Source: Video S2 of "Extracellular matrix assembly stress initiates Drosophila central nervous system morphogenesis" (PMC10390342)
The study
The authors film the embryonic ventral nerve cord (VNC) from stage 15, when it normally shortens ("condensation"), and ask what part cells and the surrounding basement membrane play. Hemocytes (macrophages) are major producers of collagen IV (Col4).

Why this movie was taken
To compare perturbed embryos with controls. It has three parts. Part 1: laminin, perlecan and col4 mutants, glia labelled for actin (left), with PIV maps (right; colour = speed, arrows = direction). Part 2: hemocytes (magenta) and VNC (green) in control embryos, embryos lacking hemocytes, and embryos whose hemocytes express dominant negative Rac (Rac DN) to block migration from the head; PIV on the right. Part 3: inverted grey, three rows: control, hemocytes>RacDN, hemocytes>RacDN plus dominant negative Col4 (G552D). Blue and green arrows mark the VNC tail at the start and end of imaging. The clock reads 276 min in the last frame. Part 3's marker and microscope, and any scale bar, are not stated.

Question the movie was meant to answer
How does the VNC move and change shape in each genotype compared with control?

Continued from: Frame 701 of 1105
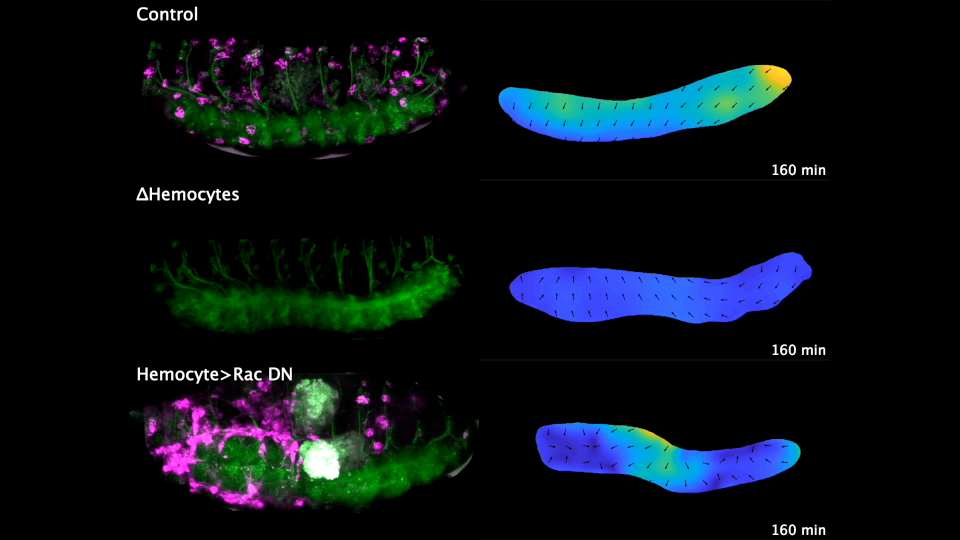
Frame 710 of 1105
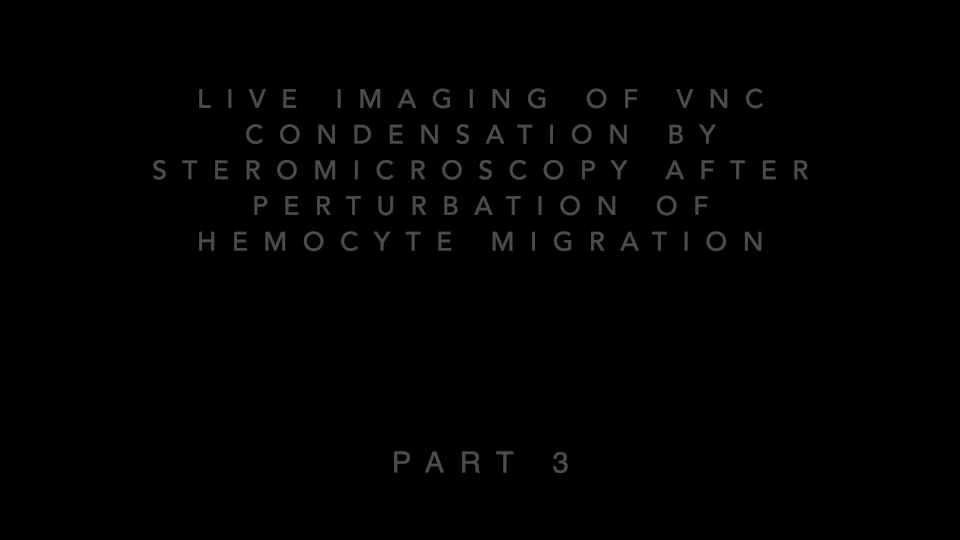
No further condensation is shown: the Part 2 recordings end and the Part 3 card is brightening, so no new embryo is visible and no developmental time can be counted.

Part 3 can test whether the stranded hemocytes distort the cord through the collagen IV they make. G552D replaces a glycine that the collagen triple helix needs. From work on similar mutations, mutant chains join normal ones and spoil trimer folding or secretion, so expressing it in Rac DN hemocytes should weaken their collagen output while leaving the cells near the head. If local collagen drives the abnormal front movement, that movement should lessen, though the cord may still fail to shorten because its rear remains undersupplied. If crowding by hemocytes or poor clearance of dying cells is responsible, it should persist. Secretory stress could complicate either result. The card specifies stereomicroscopy, which should follow whole-cord and tail displacement better than individual cells.

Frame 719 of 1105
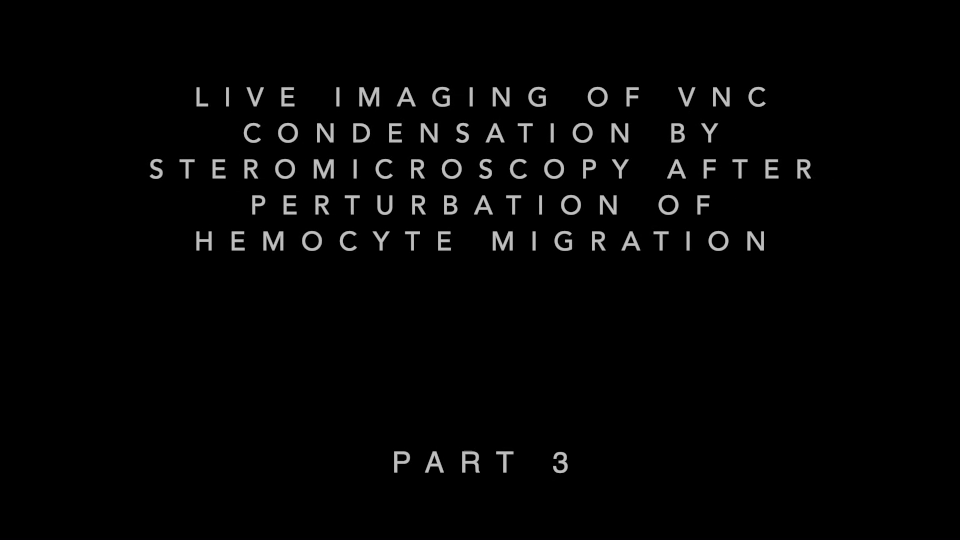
The nerve cord is still out of view: only the Part 3 card is brightening, so nothing is added about condensation and no developmental time can be counted.

The design limits what a rescue would prove. The three rows include no embryo in which normally migrating hemocytes express G552D, so a change in the double-perturbed cord must be read against Rac DN alone. From other work, flies carrying this collagen IV lesion show dominant temperature sensitivity (PMC6829409), so its strength may depend on how the embryos were reared, and normal collagen deposited before the mutant chains build up could persist. A partial effect would therefore not rule out collagen as the cause.

The tail's direction is the readout to watch. Simple failure to condense would leave it nearly still, whereas tailward travel relative to the rest of the embryo would suggest that stranded hemocytes redirect the cord, extending the front reversal seen in Part 2.

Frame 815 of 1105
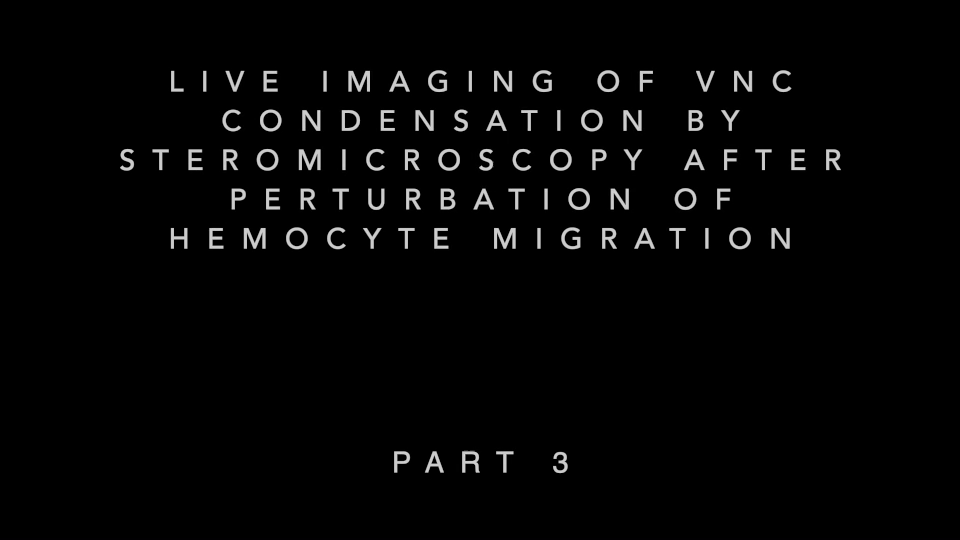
The nerve cord is still out of view: the Part 3 card stays up throughout and is only starting to fade, so no condensation has been seen and no developmental time can be counted.

The tail will have to be judged against its surroundings, because a rolling embryo or a moving gut could carry it in either direction without the cord changing length. A case for redirected movement would need the tail to travel relative to the rest of the embryo, steadily and only in the Rac DN row, and G552D to reduce that movement.

The coming recordings run to 276 min, longer than the 170 min of Part 1, so they may reach the stage when body-wall muscles begin to twitch. Twitches should jerk the cord back and forth, whereas condensation or its reversal should accumulate in one direction.

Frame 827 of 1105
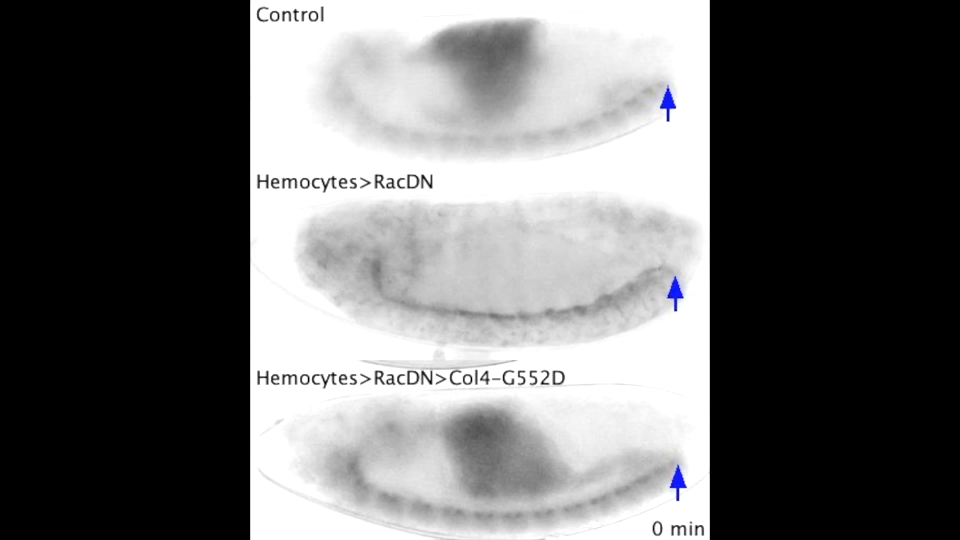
All three embryos start with a long, uncondensed nerve cord that curves from the head along the ventral side, with its tail close to the rear of the embryo. Neither stranding the hemocytes nor adding mutant collagen IV has therefore prevented the cord from reaching this stage. Later differences in tail position should mainly reflect what happens during condensation, although only one time point is shown and nothing has moved yet.

The control and G552D cords show regular segmental beading. The Rac DN cord appears as a sharp line on its dorsal side over speckled tissue, and its front bends steeply toward the head. That embryo also lacks the dense central mass seen in the other two, probably yolk-filled midgut autofluorescence. A different reporter or filter could explain both, so gut shape cannot be used to match its stage and signal strength should not be compared across genotypes. Hemocytes cannot be told apart here, so their stranding has to be assumed from Part 2.

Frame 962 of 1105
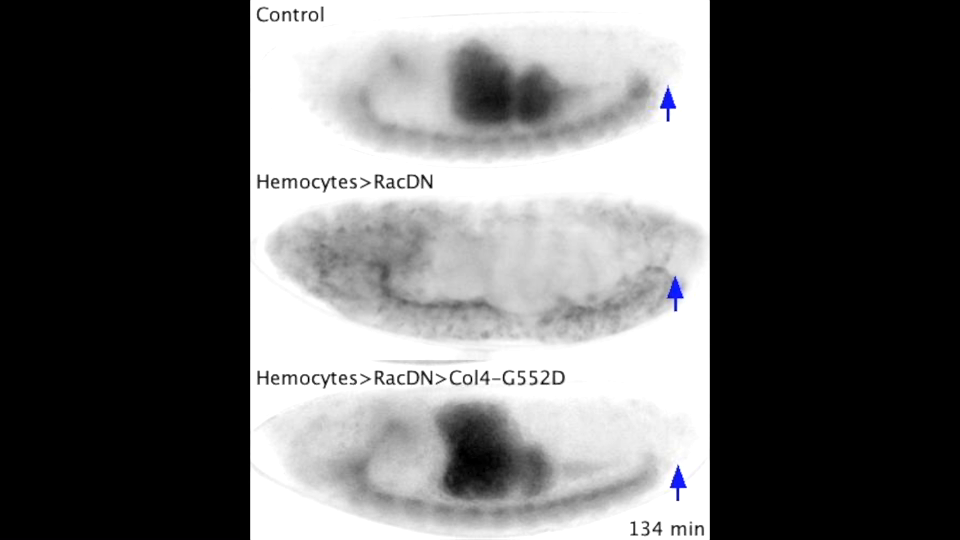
Adding dominant negative collagen IV largely restores condensation despite Rac DN. The G552D tail moves headward about as far as the control's, at a fairly steady pace, and its cord stays smooth. The Rac DN tail barely moves; a mid-cord kink appears by about 35 min and grows into a step and dip, where a pale rounded body, probably midgut, later sits. From about 60 min the cord ahead of the dip shifts headward, together with the neighbouring body wall, while the tail stays put, so the dip widens as the two halves part. Pulling apart, gut pressure or lengthening of the whole embryo fit this better than buckling under compression, although the first kink could still be a buckle.

The rescue favours misplaced collagen over missing collagen or crowding: weakening hemocytes' collagen output probably evens out the matrix, letting the cells' contraction pull the tail forward. An undersupplied rear therefore need not block shortening. However, halving the collagen IV gene dose while misdirecting hemocytes worsened condensation in earlier work (PMC5714436), so less collagen is not simply better. Hemocytes are not resolved here, and a second transgene could have diluted Rac DN and let them migrate.

The control front also drifts tailward, so such drift alone is not specific to Rac DN.

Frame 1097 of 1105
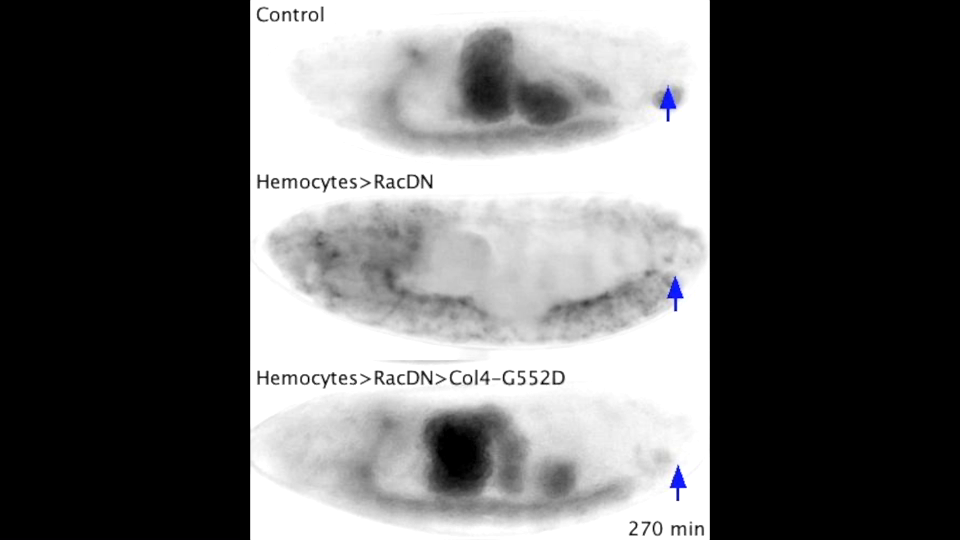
The control nerve cord goes on condensing to the end, and its front now follows tailward, so it shortens from both ends, as other work reports for condensation (PMC9905486). Its segmental beading blurs as the cord looks thicker, probably because segments are packed together. A dense spot that lay against its tail at 134 min separates by about 180 min and settles rearward while the tail moves headward. A paler spot also appears behind the G552D tail, so it is probably normal hindgut or another terminal structure, and the opposite motions rule out simple embryo drift.

The G552D tail also continues headward, making about half of its total retraction in this interval, but ends a little short of the control's and its front shifts less. Rescue is substantial but incomplete, perhaps because the rear remains undersupplied with collagen.

The Rac DN tail stays at its starting position, and the mid-cord dip becomes a broad V filled by pale, probably midgut, tissue. Whether the cord is thinned, broken or out of focus there cannot be told. Its midgut still forms rounded lobes, arguing against general developmental arrest.

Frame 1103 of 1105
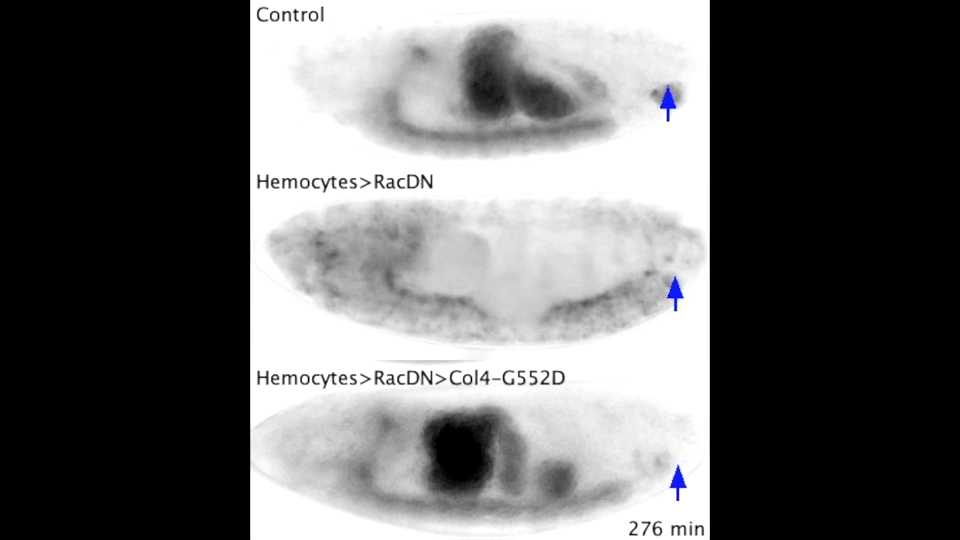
The three nerve cords hold the positions they had at 270 min: over these last 6 minutes no tail advances measurably, which is too short at the earlier pace to tell whether condensation has ended. The control's midgut lobes change shape slightly while its tail stays put. This is probably gut movement, and the crisper dorsal edge of the cord could be a small tilt or focus change.

The end state separates the genotypes: the control cord is compact, the Rac DN cord is still long with its V-shaped dip, and the G552D cord is smooth and nearly as retracted as the control's. The Rac DN tail never travels tailward, so here stranding blocks its retraction rather than reversing it; the reversal in Part 2 was confined to the front. Together, the parts fit a model in which cells drive shortening and evenly placed collagen IV lets it proceed coherently. One embryo per genotype, unseen collagen and possible Rac DN dilution keep this provisional.

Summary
The embryonic nerve cord shortens as its tail moves toward the head; probably glia and neurons contract, while the basement membrane turns that contraction into coherent movement. In Part 1 (0–170 min), the perlecan mutant's tail retracted, fastest at about 40–110 min, shortening the visible cord by about 16%, a minimum. The laminin cord's visible length fell about 9%, partly because the whole cord slid headward, and it notched mid-cord. The col4 cord shortened only about 3%, with rear motion fading by about 70 min, although glia stayed actin-rich in all three.

In Part 2, control hemocytes lined the cord from the start and its tail moved fast at about 40–140 min. Without hemocytes the cord crept headward with little compression and bent gently. Rac DN hemocytes massed around the front, which moved tailward, clearest at 70–110 min, against a rear that scarcely moved.

In Part 3 (0–278 min), the control cord became compact. The Rac DN cord kinked by about 35 min and its tail stayed put, whereas adding G552D let the tail retract about 85% as far as the control's, by the authors' start and end marks. Probably evenly placed collagen IV matters, but collagen was never seen.

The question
The movie answers this partly: clearly for these embryos, less so for cause. Compared with control, the hemocyte-free cord moves slowly and barely shortens (frames 539–701). The Rac DN cord bends while its front transiently reverses (680); in Part 3 its tail does not retract and a V-shaped dip forms (962–1103). G552D largely restores tail movement and a smooth shape (962–1103).

The matrix mutants have no control in Part 1, so within it they can only be ranked: perlecan shortens most, laminin less, col4 hardly at all (242–413). A control with labelled glia in the study's Video S1 shortened by about a quarter over a similar time, so all three may fall short, though stages are not matched. Earlier work found that lowering collagen IV gene dose while misdirecting hemocytes abolished condensation (PMC5714436), so the G552D rescue is not explained by less collagen alone. One embryo per genotype, possible embryo or gut movement, and possible dilution of Rac DN by a second transgene limit the explanation.

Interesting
First, the two Rac DN embryos deform differently. In Part 2 the hemocyte-encased front moves tailward against a nearly fixed rear and the cord bends at the boundary, as if compressed. In Part 3, from about 60 min, the cord ahead of the dip moves headward with the body wall while the tail stays, as if pulled apart. A stiffness step could localise either, and gut pressure could deepen it. I am fairly sure of the motions, unsure of the cause. Imaging tagged collagen IV, measuring stiffness across the boundary and marking the midgut would test this.

Second, the laminin cord notches and its glial network shows rounded gaps, whereas the col4 cord becomes lumpy with little net motion. Laminin may anchor glia while collagen IV carries load along the cord. This is tentative: earlier defects could contribute. Stage-specific depletion and laser cuts would help.

Third, a dense spot beside the control tail in Part 3 separates after about 150 min and settles rearward; a paler spot appears behind the G552D tail. It may be hindgut or another terminal structure whose release helps retraction, or an unrelated neighbour. I am confident of the separation, not of its identity; a hindgut marker and local ablation could decide.

